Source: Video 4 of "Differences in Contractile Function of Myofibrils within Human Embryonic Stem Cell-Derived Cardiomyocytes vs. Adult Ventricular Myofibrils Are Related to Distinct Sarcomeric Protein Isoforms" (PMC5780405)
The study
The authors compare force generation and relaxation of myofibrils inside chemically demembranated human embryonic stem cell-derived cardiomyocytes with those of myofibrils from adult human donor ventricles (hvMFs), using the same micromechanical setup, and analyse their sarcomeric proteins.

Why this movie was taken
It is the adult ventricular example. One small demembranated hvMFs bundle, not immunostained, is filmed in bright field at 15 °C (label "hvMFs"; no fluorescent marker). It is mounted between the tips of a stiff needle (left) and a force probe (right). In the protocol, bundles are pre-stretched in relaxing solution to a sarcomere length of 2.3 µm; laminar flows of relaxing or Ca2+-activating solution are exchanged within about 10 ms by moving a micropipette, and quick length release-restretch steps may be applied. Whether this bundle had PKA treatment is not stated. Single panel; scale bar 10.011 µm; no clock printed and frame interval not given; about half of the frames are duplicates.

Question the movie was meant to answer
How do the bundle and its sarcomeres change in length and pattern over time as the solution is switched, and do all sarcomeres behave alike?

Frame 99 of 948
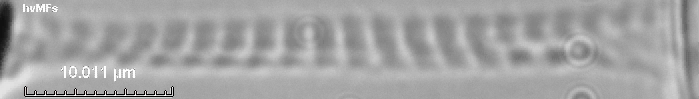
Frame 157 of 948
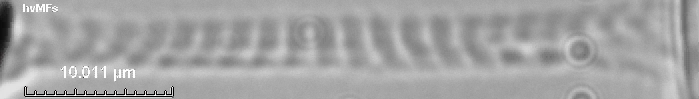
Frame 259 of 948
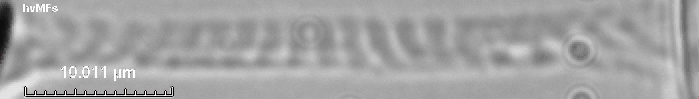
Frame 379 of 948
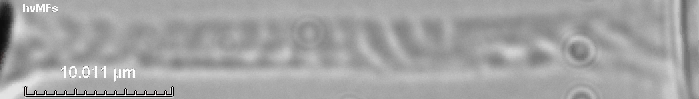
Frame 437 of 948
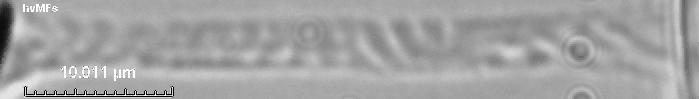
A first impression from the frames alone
Yielding is centred on one Z-disc and does not reset when the bundle goes slack. Seen: the spacing of these two A-bands is already long at rest (about 2.5 µm in the notes). It grows to about 2.8 µm during contraction, and the gap becomes the palest spot in the bundle from about frame 109. It is still about 2.8 µm at frame 443, when probe force is low after the slack, and it shortens only slightly after relaxation. Established: if the dark bands are A-bands, an A-to-A distance spans one Z-disc and the two half-sarcomeres facing it, not one whole sarcomere. Inference: the notes' 'long sarcomere' may be two neighbouring weak half-sarcomeres, one overstretched half-sarcomere, or a damaged Z-disc. Being long at rest would then predict where the yield occurs. Failure to shorten during an active slack suggests lost overlap re-forming poorly, or a structural break, rather than ordinary load-dependent strain.

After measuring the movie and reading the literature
One stretched sarcomere gap beside an equally stretched neighbour
When this one strip of human heart muscle contracts between fixed ends, two of the ten repeat distances tracked along its lower edge, side by side near the probe, become longer while the others shorten, and the one singled out recovers only a little over half its gain once calcium is removed.

What cannot be tested comes first. There is one adult bundle, one contraction and no Z-disc label, and the bundle is out of view while slack. So neither a Z-disc origin nor behaviour during slack can be decided.

The first reader's numbers for the pair are largely right: 2.54 µm at rest, 2.84 at the plateau, about 2.85 just after the mechanical step, 2.68 at the end. The pale gap widens roughly symmetrically.

The claim built on them fails or narrows. First, yielding is not confined to one Z-disc. A fixed dust ring hides the next band; with the ring divided out, the next interval is longer at rest (2.76 µm) and also stretches, to somewhere between 3.1 and 3.6 µm. At frame 437, 2 of 10 tracked lower-strand intervals are longer than at rest and they are neighbours; the middle row has 0 of 8. Second, frame 443 follows a 50 ms release and restretch, when force is already near half of maximum. It is not a slack frame. Third, the pair recovers 56% of its gain after calcium removal, not 'only slightly'. Fourth, filaments should still overlap at 2.85 µm (established knowledge).

Some measurements go against an ordinary reading. The pair hardly changes across the restretch, while all 8 middle-row intervals end up longer. Its residual of 0.13 µm is flat over the last 80 frames and exceeds tracking scatter; only it and its left neighbour, 2 of 10, end longer than at rest. In the lower strand, resting length tends to go with lengthening (rho 0.61, p 0.06) and residual (rho 0.68, p 0.03), but the middle row gives the opposite sign for lengthening, and the left neighbour, with the same resting length as the pair, was shortening at frame 157.

The stem-cell movie with stained Z-discs shows no yield in its resolved arm; the third movie is unreadable for this. Figure 5D shows stained adult bundles, but only before activation.

The nearest paper opened, on rabbit psoas myofibrils, already reports that sarcomeres long at rest tend to lengthen on activation and return near their passive length, with 0.2 µm reliability. In human cardiac myofibrils weaker sarcomeres are known to give in relaxation. I read this as ordinary sarcomere non-uniformity (about 80%). The cause is untested. What is left as new is one interval in one bundle.

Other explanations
1. Damaged Z-disc or two weak half-sarcomeres facing one Z-disc. For: roughly symmetric gap widening; S12 insensitive to the step; residual +0.13. Against: the next interval lengthens too; S12 recovers 56%; no Z or M line visible. About 7%, untested.

2. Resting length decides who yields. For: the longest (S23, 2.76) yields; lower-strand resting length against change at 437 rho 0.61, p 0.06, and against residual rho 0.68, p 0.03 (n=10, dependent intervals, several tests). Against: S01 rests at 2.55, equal to S12, but was 2.05 at frame 157 while S12 was 2.56; middle row rho -0.38, p 0.35, n=8. Mixed; can coexist with the best explanation.

3. Lasting change (plastic strain, lattice damage). For: flat residual in the last 80 frames. Against: small; one cycle; recording ends about 3 s after relaxation (timing inferred by matching Fig 1C). About 8%.

4. Dust, focus or strand overlap. Excluded for S12 length in contraction, when B1 and B2 lie some 44 px or more left of the ring (B2) and raw equals corrected. Not excluded for S23's size, nor for the brightness of the pale spot, which sits about 5 px above the band row in the cleft between strands. About 5%.

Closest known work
PMC10808998 (opened), nearest: 412 sarcomeres in 20 rabbit psoas myofibrils, A-band centroid spacing, fixed length, three cycles. Same: activation raises non-uniformity; sarcomeres long at rest tend to lengthen; passive lengths afterwards match those before (slope about 1, r2 0.83-0.88; 0.2 µm reliability). This already tests 'longest resting spacing yields'. Differs: skeletal, single myofibrils; no release-restretch in what I read.
PMC7932984 (passages opened): human and mouse cardiac myofibrils; weaker sarcomeres 'give' in relaxation. Differs: not activation.
PMC4821266, PMC7726039, PMC13574337: search openings only, not opened.
Left as new: at most one adult human cardiac example, and one interval insensitive to a restretch with a residual of +0.13 µm.

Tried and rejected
Fixed-row profile gave S12 = 2.89 at the end because the strand had left the row window; replaced by 2D tracking. Upper-strand tracking failed in contraction as bands merge. S01 and neighbours below an A-band length (1.04-1.31 µm, 771-789) are not believed; this also weakens the third 'longer' interval there. S23's apparent -0.36 µm at the restretch is not kept: on B2's row it may vanish. Resting-length correlation gave opposite signs in the two rows.

